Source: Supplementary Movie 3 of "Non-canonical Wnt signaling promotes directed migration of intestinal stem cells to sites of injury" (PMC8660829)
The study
The authors image live, whole-mount intestines of adult female Drosophila ex vivo to study how intestinal cells behave at rest and after damage, either gut infection or laser ablation.

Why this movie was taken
It examines one cell type, the enteroblasts (EBs, post-mitotic precursor cells), after infection. Cytoplasmic GFP (shown in grey) was expressed in EBs for four days using the Su(H) promoter. The fly was fed Ecc15, a bacterium that damages enterocytes, for 16 hours; the intestine was then dissected, embedded in agarose and imaged in the posterior midgut by spinning disk confocal microscopy. Single panel, 81 x 81 µm (500 x 500 pixels), one frame every 10 min; the clock (hours:minutes:seconds) runs from 00:00:00 to 02:30:00. Coloured dots and trailing lines are manual tracks of individual cells, placed at the most distal region of the cell cortex; colours only distinguish tracks, and blue is used twice. There is no uninfected control in this movie.

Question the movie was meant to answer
How do the shape and position of EBs behave over time after infection?

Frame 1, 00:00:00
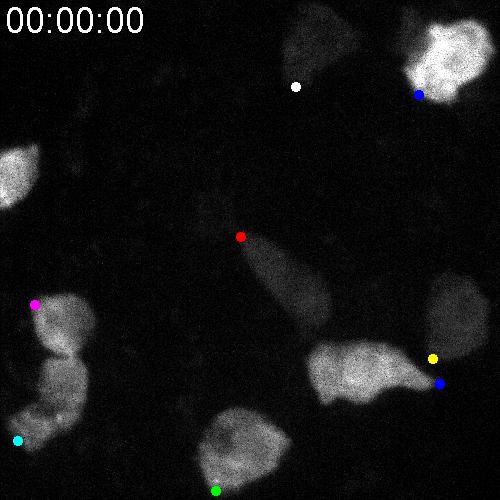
The adult fly midgut is a single-layered epithelium made mostly of large absorptive enterocytes, with stem cells and their enteroblast daughters lying at its base. In other work, Notch signalling from a stem cell switches on Su(H)-dependent transcription in an enteroblast, which then waits, often for days, before growing and integrating as an enterocyte. Ecc15 injures enterocytes, and the resulting stress and cytokine signals drive stem cell division and enteroblast differentiation. This movie asks whether infection also makes these post-mitotic precursors change shape or move.

Sixteen hours into infection, the enteroblasts lie scattered among unlabelled neighbours, and their shapes differ widely. Several are compact or rounded, about 10–15 µm across. One faint cell is a spindle some 20 µm long, and the bright cell below it narrows into a single tapered process with a blunt, irregular opposite end. That polarity suggests a protruding or migrating cell, but one frame cannot separate motility from squeezing between enterocytes. At one side, labelled cells touch in a chain, possibly related or simply gathered there. GFP levels vary severalfold, probably reflecting differences in driver activity, enteroblast age or depth. Without an uninfected control, these shapes cannot yet be attributed to infection.

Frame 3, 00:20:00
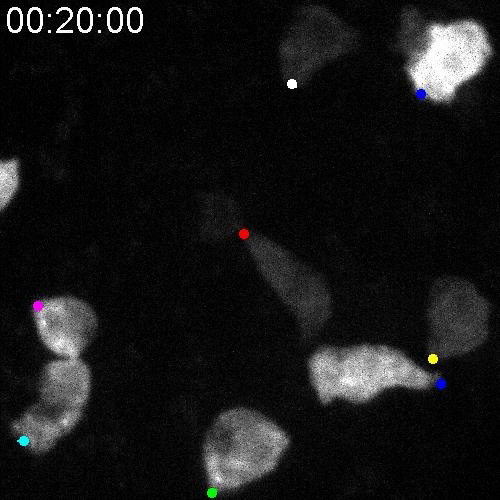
The enteroblasts are gaining GFP signal. In 20 minutes the unsaturated cells brighten by roughly 15–30%, and the very faint cell at the spindle's tip rises out of the background in parallel, so it was probably there from the start. Continuing Su(H)-driven expression would do this, as would GFP maturation or a change of focus.

One enteroblast is also moving relative to the others. The cell at the edge of the field withdraws its visible margin by about 3 µm, 1 µm and then 2 µm, while its tip slides sideways and the nearby chain shifts less than 1 µm the other way. That mismatch argues against drift of the whole gut. Active retraction of one end, crawling along the epithelial base or local tissue deformation could explain it, and most of the cell lies out of view.

The other enteroblasts mainly adjust their outlines. The spindle cell's rear end draws out into a slightly longer tail, and the large cell below the chain narrows a little while one corner lengthens. The tapered cell keeps its process in place, so its polarised shape has not yet led to net migration.

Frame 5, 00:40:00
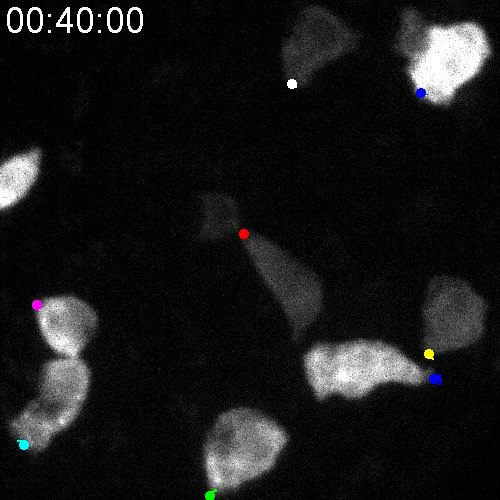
The enteroblast at the edge of the field reverses direction and sends its visible end back out, tapering to a point. It gains about 3.5 µm, most of it in the first ten minutes, and so recovers all of its earlier withdrawal. This looks more like reversible extension and retraction of one end than crawling away, probably driven by actin and myosin. The nearby chain barely moves, which argues against whole-gut drift, but the hidden part of the cell could still be moving.

The spindle cell keeps its narrow tip in place while its broad end shifts by 1–1.5 µm and its flank flattens. The tapered cell and its faint neighbour also shift, by about 1 µm in a similar direction. That shared movement suggests local tissue deformation, which may explain part of the spindle's change. The tapered cell's process draws back further than its blunt end moves, so the cell also shortens by nearly 1 µm. No enteroblast has clearly migrated yet, so shape changes exceed net displacement so far. GFP keeps rising in all of the unsaturated cells.

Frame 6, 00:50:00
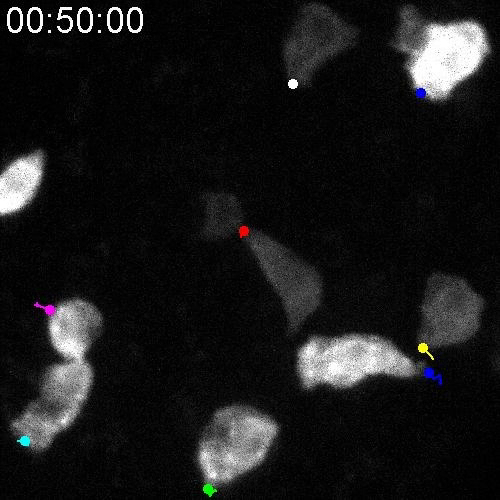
Most of the displacement in this interval probably belongs to the tissue rather than to migrating enteroblasts. The tapered cell moves about 1.5–2 µm with its process and blunt end nearly unchanged, and the faint rounded cell beside its tip moves in the same direction, but only about half as far. The large cell below shifts by about 1.5 µm. The edge cell and the chain's end cell move the opposite way, by about 0.5–1 µm, so the two sides converge. Rigid drift would not do that. Local deformation of the epithelium, perhaps from visceral muscle or relaxation of the explant, would.

Some cells are also squeezed as they move. The rounded cell at the end of the chain draws in its outer margin by about 1–1.5 µm while its opposite side advances slightly less, so it mainly slides toward the field's centre and narrows by about 0.5 µm, keeping its contact with the next cell. The large cell loses about a tenth of its visible area. Compression by unlabelled neighbours fits both, though cortical contraction could contribute. The spindle's tail bends 1–1.5 µm, following the adjacent tapered cell, which may be passive.

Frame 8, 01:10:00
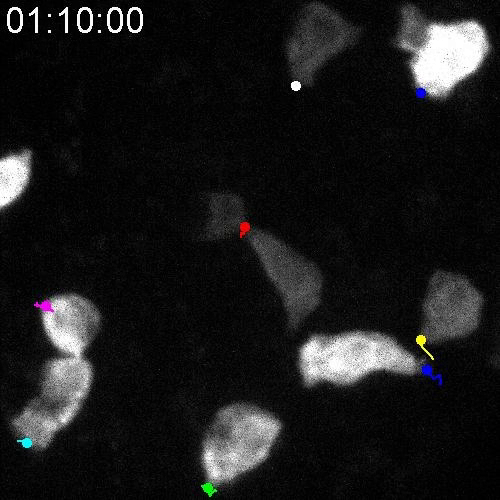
The converging tissue reaches its furthest point and then springs back, carrying the enteroblasts with it. For the first ten minutes the large cell and the tapered cell each move about another 1 µm toward the chain, and the large cell is narrower than before. In the next ten minutes both return by about the same amount, and the large cell widens again. This reversal in separate cells at the same time is what elastic deformation would predict, and crawling would not readily explain it.

The rounded enteroblast at the end of the chain follows the same timing from the other side. It stays narrow at first, then its outer corner moves back out by about 1.5 µm and its free end by about 1 µm, while its inner side shifts about 0.5 µm. Its neck to the neighbour holds, and that neighbour stays put. Passive release may explain most of this, with cortical relaxation or renewed protrusion adding to the corner's movement.

The edge enteroblast withdraws about 2 µm in those same ten minutes and in a similar direction, so the two may share a local tissue pull. Its repeated reversals still favour oscillation over directed crawling. No enteroblast has clearly changed its place among its neighbours.

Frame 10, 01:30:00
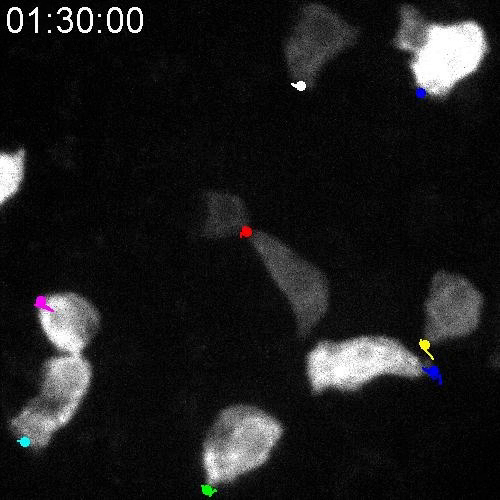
The tapered enteroblast is carried back toward where it started, supporting reversible tissue deformation over migration. Its body shifts by about 1–1.5 µm, mostly in the first ten minutes, reversing part of its earlier displacement. The movement is toward the side its process points to, but the two ends do not move equally. The blunt end advances about 1.3 µm and the process tip only about 0.4 µm, so the cell shortens by nearly 1 µm. The process is not extending as a productive leading edge here. Rear retraction or compression along the cell could explain the shortening.

The spindle cell bends as it is drawn the same way. Its tail moves 1–2 µm and its flank about 1 µm, but its narrow tip and the faint cell there move less. Anchorage at that end, with passive pull from surrounding tissue, would explain this gradient, though active extension of the tail remains possible. The faint rounded neighbour shifts less than the tapered cell, so the two are not rigidly coupled.

The edge enteroblast withdraws about 1 µm, then pauses. The chain's end cell pushes its outer margin out slightly further, while the remaining cells barely change shape. None has visibly swapped neighbours.

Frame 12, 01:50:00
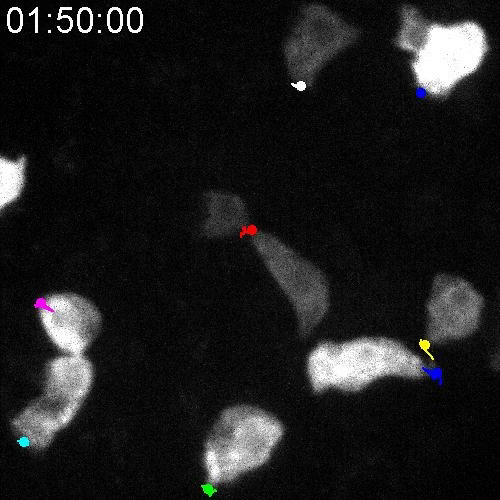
The edge enteroblast is probably carried by a brief, reversible tissue movement rather than crawling. By 01:40 its pointed tip and lower margin have both moved about 3–5 µm toward the chain, with part of the cell slipping out of view. By 01:50 most of that is undone, leaving about 1 µm of net displacement. The chain's end cell and the rounded neighbour of the tapered cell shift about 1 µm in the same direction, and the tapered cell about half as much. All then recover at least partly, while the far group of enteroblasts barely moves. Visceral muscle contraction could produce this uneven pull, but ten-minute sampling cannot resolve a twitch. This weakens my 00:40 preference for actin-driven extension of the edge cell.

The spindle's narrow tip may withdraw slightly, by under 1 µm, close to tracking error, while its tail stays put. The other enteroblasts largely keep their shapes, the chain's neck holds, and none changes neighbours.

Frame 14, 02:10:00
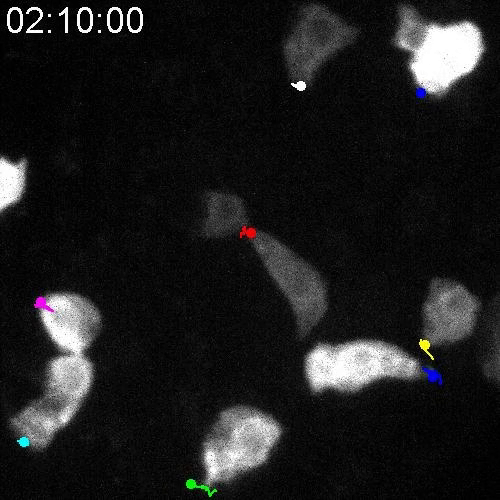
The tissue around the tapered enteroblast is probably deforming gently again, and the labelled cells are carried along rather than crawling. Over the 20 minutes the tapered cell shifts about 0.5–0.7 µm toward the chain with its blunt end and process moving together, and in the second ten minutes its rounded neighbour shifts nearly 1 µm. A very faint labelled cell beyond them comes further into view, through the same displacement, rising GFP or a change of focus. The chain barely moves, so this is a local strain rather than whole-gut drift.

The large enteroblast is the possible exception. Its track, placed at the most distal cortex, jumps about 2.5 µm outward from the lengthened corner in the first ten minutes, while the visible body shifts less than 0.5 µm. The cell may have extended a process too thin or dim to see here, but a change in manual placement could give the same jump. Either way, its body does not follow, and no enteroblast changes neighbours.

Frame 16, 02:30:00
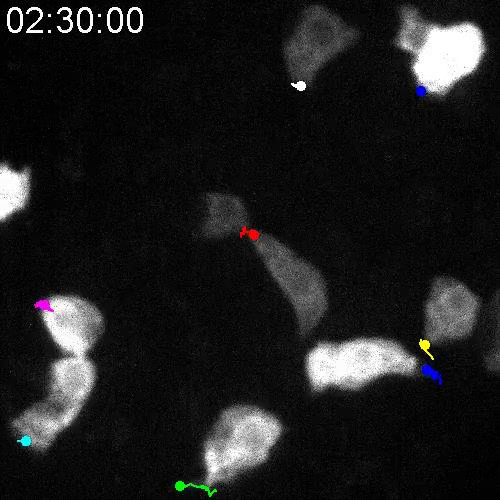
The enteroblasts end the movie in place, still adjusting their ends by about a micrometre or less. The tapered cell's visible process draws back by about 0.5 µm while its blunt end stays still, and its tracked tip, which includes the dimmest part, withdraws about 1.3 µm, mostly in the second ten minutes. Actomyosin-driven retraction would fit, though compression by unlabelled neighbours could do the same. The spindle's narrow tip also draws back about 0.5 µm while its tail holds, extending the small retraction suspected at 01:50.

The large enteroblast's track advances another 2 µm or so in the same direction, mainly in the first ten minutes, although its body stays put. This second outward step favours a thin, dim process over a single placement error, but no GFP-filled process is visible here.

The edge cell's tip shifts nearly 2 µm toward the chain, and the chain moves about 0.5 µm, probably with local tissue strain. The rise in GFP has almost levelled off, after unsaturated cells gained about 1.6- to 2.6-fold since 00:00. None of the cells visibly swaps neighbours. Attributing this behaviour to infection still needs an uninfected control.

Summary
Enteroblasts are post-mitotic stem cell daughters that sit at the base of the midgut epithelium until they grow and integrate as enterocytes. In other work, Ecc15 damage speeds up this programme (PMC3022776). Here, 16 hours into infection, their shapes range from rounded to spindle-shaped and tapered. Over 2.5 hours they adjust these shapes while holding their places. The edge enteroblast retracts by 00:20, extends by 00:40 and retracts again by 01:10, so I cannot call it directed crawling. The two sides of the field converge until 01:00, then spring back, probably because the tissue deforms, perhaps under visceral muscle pull. The tapered cell is carried about 4 µm by 01:00 and regains about half by 01:30, while its rounded neighbour stays displaced. By 02:30 the tapered cell has shortened by about 3 µm, gradually, while its blunt end is near its starting place. From 02:00 the large cell's cortical track moves outward, but its body stays. GFP rises in every enteroblast that is not saturated, fastest in the first hour. No labelled cell visibly changes neighbours.

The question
Partly answered. After infection, enteroblasts remodel their ends by a few micrometres, often reversibly, but their bodies stay almost in place. Comparing 00:00 with 02:30, most tracks end within about 3 µm of their start, under one cell length, and the two cells near the upper edge within about 1 µm. The large cell's track travels about 6 µm, but its body does not follow. By contrast, in the study's companion movie of stem cells after Ecc15, several nuclei travel about 8–14 µm over a similar time. A polarised shape therefore does not imply migration over this period. In other work, activated enteroblasts form basal, actin-rich protrusions and occasionally migrate (PMC9545526). The movie cannot show whether infection alters this behaviour, because there is no uninfected enteroblast control, or whether cells migrate earlier or later.

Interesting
First, the large enteroblast may extend a process invisible in cytoplasmic GFP, since its track ends about 4 µm beyond its visible corner at 02:30. It could be probing the tissue. Confidence is low, because manual placement could explain it; a membrane or F-actin reporter with faster z-stacks would test it.

Second, unsaturated enteroblasts brighten about 1.6- to 2.6-fold, and most lose 10–40% of their visible area, the rounded neighbour of the tapered cell most of all. Signal summed over a cell also rises, so compaction alone cannot explain it, and cells that start equally bright diverge, so display scaling alone cannot either. The enteroendocrine cells in the companion infected movie hardly brighten. Continuing Su(H)-driven expression with some compaction is my best guess; GFP maturation or focus could contribute. I am confident of the change but not its cause. Volume measurements with a constitutive second fluorophore would separate these.

Third, dim cells lie against brighter ones, at the spindle's tip and beside the brightest cell. They may be relatives of different age or Notch activity, or chance neighbours. Confidence is low; clonal lineage labelling with a Notch reporter would tell.

